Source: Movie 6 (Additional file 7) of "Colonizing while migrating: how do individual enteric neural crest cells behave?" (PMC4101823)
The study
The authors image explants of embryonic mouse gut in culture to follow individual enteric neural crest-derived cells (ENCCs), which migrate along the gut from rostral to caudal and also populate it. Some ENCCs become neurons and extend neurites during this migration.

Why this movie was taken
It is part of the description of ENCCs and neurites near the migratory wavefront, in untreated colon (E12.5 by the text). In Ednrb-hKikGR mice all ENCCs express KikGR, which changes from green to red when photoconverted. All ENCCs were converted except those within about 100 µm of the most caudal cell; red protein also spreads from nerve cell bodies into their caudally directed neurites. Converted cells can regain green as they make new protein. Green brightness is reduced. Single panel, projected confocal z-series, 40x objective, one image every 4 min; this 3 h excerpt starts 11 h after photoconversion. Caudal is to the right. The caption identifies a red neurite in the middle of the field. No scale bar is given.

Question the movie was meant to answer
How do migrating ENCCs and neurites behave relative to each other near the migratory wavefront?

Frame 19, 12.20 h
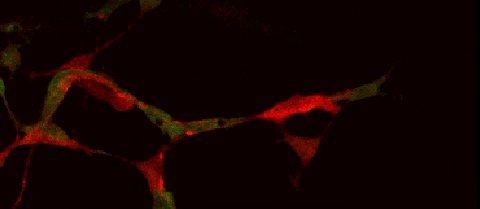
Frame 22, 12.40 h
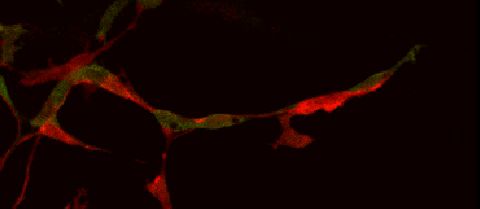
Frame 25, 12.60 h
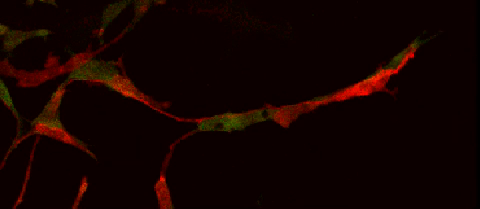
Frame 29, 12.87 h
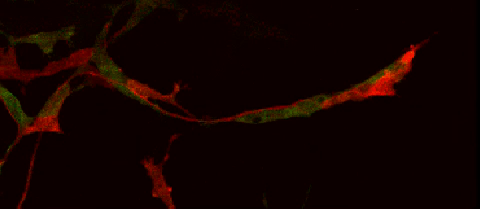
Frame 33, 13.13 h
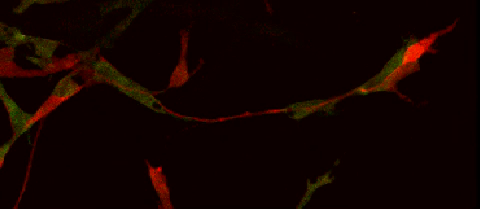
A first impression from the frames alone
ENCCs at a fork give up the direct caudal route and detour along the strand that carries the persistent neurite. Seen: from 12.20 h a strongly converted ENCC and a mixed-label ENCC sit at the lower junction, and the converted cell holds a long process out on the lower bridge. That process persists to about 12.80 h, shortens by 12.87 h, and by 12.93 h the cell has lined up with the oblique strand. Both cells then climb the strand, reach the upper junction by about 13.40-13.60 h and turn caudally. The lower bridge has lost its far connection by about 12.40 h and shows no lasting thin fibre. The oblique strand carries a converted fibre that outlasts the cells passing over it. Inference: path choice may depend on a stable neurite rather than on the shortest caudal route, so neurites could decide which network branches survive. The main alternative is that the broken bridge left only one path.

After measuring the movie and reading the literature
Cells reroute as a bridge of cells breaks
At one fork in the forming gut nervous system, two migrating cells ended up on a side strand containing a nerve-like fibre, one leaving the direct bridge just before it snapped and one turning well after, so the movie does not show that the fibre decided the route.

The decisive test cannot be run here. To show that neurites choose the path, many forks with intact neurite-bearing and neurite-free branches must be scored. This movie gives one fork, two cells and no neurite marker.

The sequence the reader saw is real. A converted cell arrives at the lower junction, enters the root of the direct caudal bridge, holds a long process out to about 12.80 h, turns by 12.93 h, climbs the oblique strand, reaches the upper junction near 13.5 h and moves caudally. A mixed-label cell precedes it.

The two cells differ in timing. The bridge breaks at frames 20-21 while the cell at its far end moves away. The converted cell turned 36-40 minutes after that, so for it the direct route was already gone. The mixed-label cell is evidence the other way: it advanced on the bridge to frame 14, receded by 17, and was replaced there by the converted cell at 17-18, before the break. The bridge was then no thinner than when that cell advanced. Bridge failure therefore accounts for one of two cells. The other may have chosen, been pushed aside by the arriving cell, or wandered; its identity through the junction is by eye.

A fibre does not compel cells. The same fibre lines a fourth arm in 46 of 46 frames, and no cell is seen to enter that arm from the fork after frame 10, although it leads rostrally. One other converted cell leaves the fibre-bearing strand, returns and crosses it. Nor is the bridge shown to have lacked a fibre while intact, since it carried red-dominant thread. After the break nothing lasted on its line. Calling the oblique fibre a neurite is a likely inference: the paper's arrows mark only the caudal strand.

The source paper already says that cells usually use nearby neurites as substrates, can leave them, and that chains can break to reveal no neurite. Its supplement describes a cell exploring both branches at a junction and mostly adhesive encounters. Figure 7D shows this movie but crops the fork. A commentary cites mutants with disordered neurites and no obvious colonisation deficit.

What is seen is a retreat, a break and a delayed turn. Adhesion, tension and neurite guidance as causes are untested. The most likely account, at about 0.6, is loss of the bridge followed by joining the surviving strand, with the mixed-label cell as its exception. This is a new instance of known behaviour, of modest interest.

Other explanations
1. Neurite-directed choice (reader), about 0.18. For: 2 of 2 cells end on the fibre-bearing strand; B leaves the bridge before the break, without prior thinning; the paper says ENCCs usually use a nearby neurite as substrate. Against: C, at the same fork, entered the bridge first; the fourth arm bears the same fibre throughout 46 of 46 frames and stays mostly 3-7 px wide from frame 8 (local widenings to 14 px) with no cell seen to enter it from the fork in frames 10-46, though it leads rostrally; one other converted ENCC leaves the fibre-bearing strand in frames 28-35, returns and crosses it in 41-44; the bridge carried red-dominant thread while intact (R 50-105, G 0-7 at x 105-125 in frame 6), so it is not shown to be neurite-free.
2. Crowding, about 0.12. C replaces B at the bridge root in frames 17-18, so C may have displaced B; not separable from a choice by B.
3. Random exploration or an unseen cue, about 0.10. The paper describes complex paths and a cell exploring both branches at a junction.
Artefact is unlikely (gap seen in both channels).

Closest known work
Nearest: PMC4101823 (source; opened). Same: this movie, neurites as substrates, chains breaking without neurites, cells leaving neurites, adhesive joining of chains. Left as new: only the sequence at this one fork (retreat of one cell, break, delayed turn of another).
PMC4096386 (commentary; opened): cites planar cell polarity mutants with disordered neurites and no obvious colonization deficit, arguing migration is independent of neurite orientation. No forks.
PMC3725693 (review; opened): cells detach from chains, form new ones or advance along existing ones; neurites grow along chains; chain structure persists. No neurite-dependent branch choice.
PMC8222382 (search abstract only): later network-to-grid transition with longitudinal fibres; different stage.

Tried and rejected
Frame jumps, saturation and drift as causes: none. Thinning as the trigger for cell B's retreat: tested and not supported, so my earlier claim that B left a bridge already thinning is withdrawn. A fibre left on the bridge line: none in frames 31-43, while the fourth arm is detected in 46 of 46 frames. Scorable forks in Movies 4 and 5: none. Wide readings on the bridge line in frames 23, 24 and 27 are the bent tip of cell C's process, not a body. Movies 1-3 not opened: 10x, no neurite marked at a fork. A micrometre scale from Fig. 7D would be approximate, so pixels are used. Literature searches found no neurite-dependent branch choice by ENCCs; these reach open papers only.

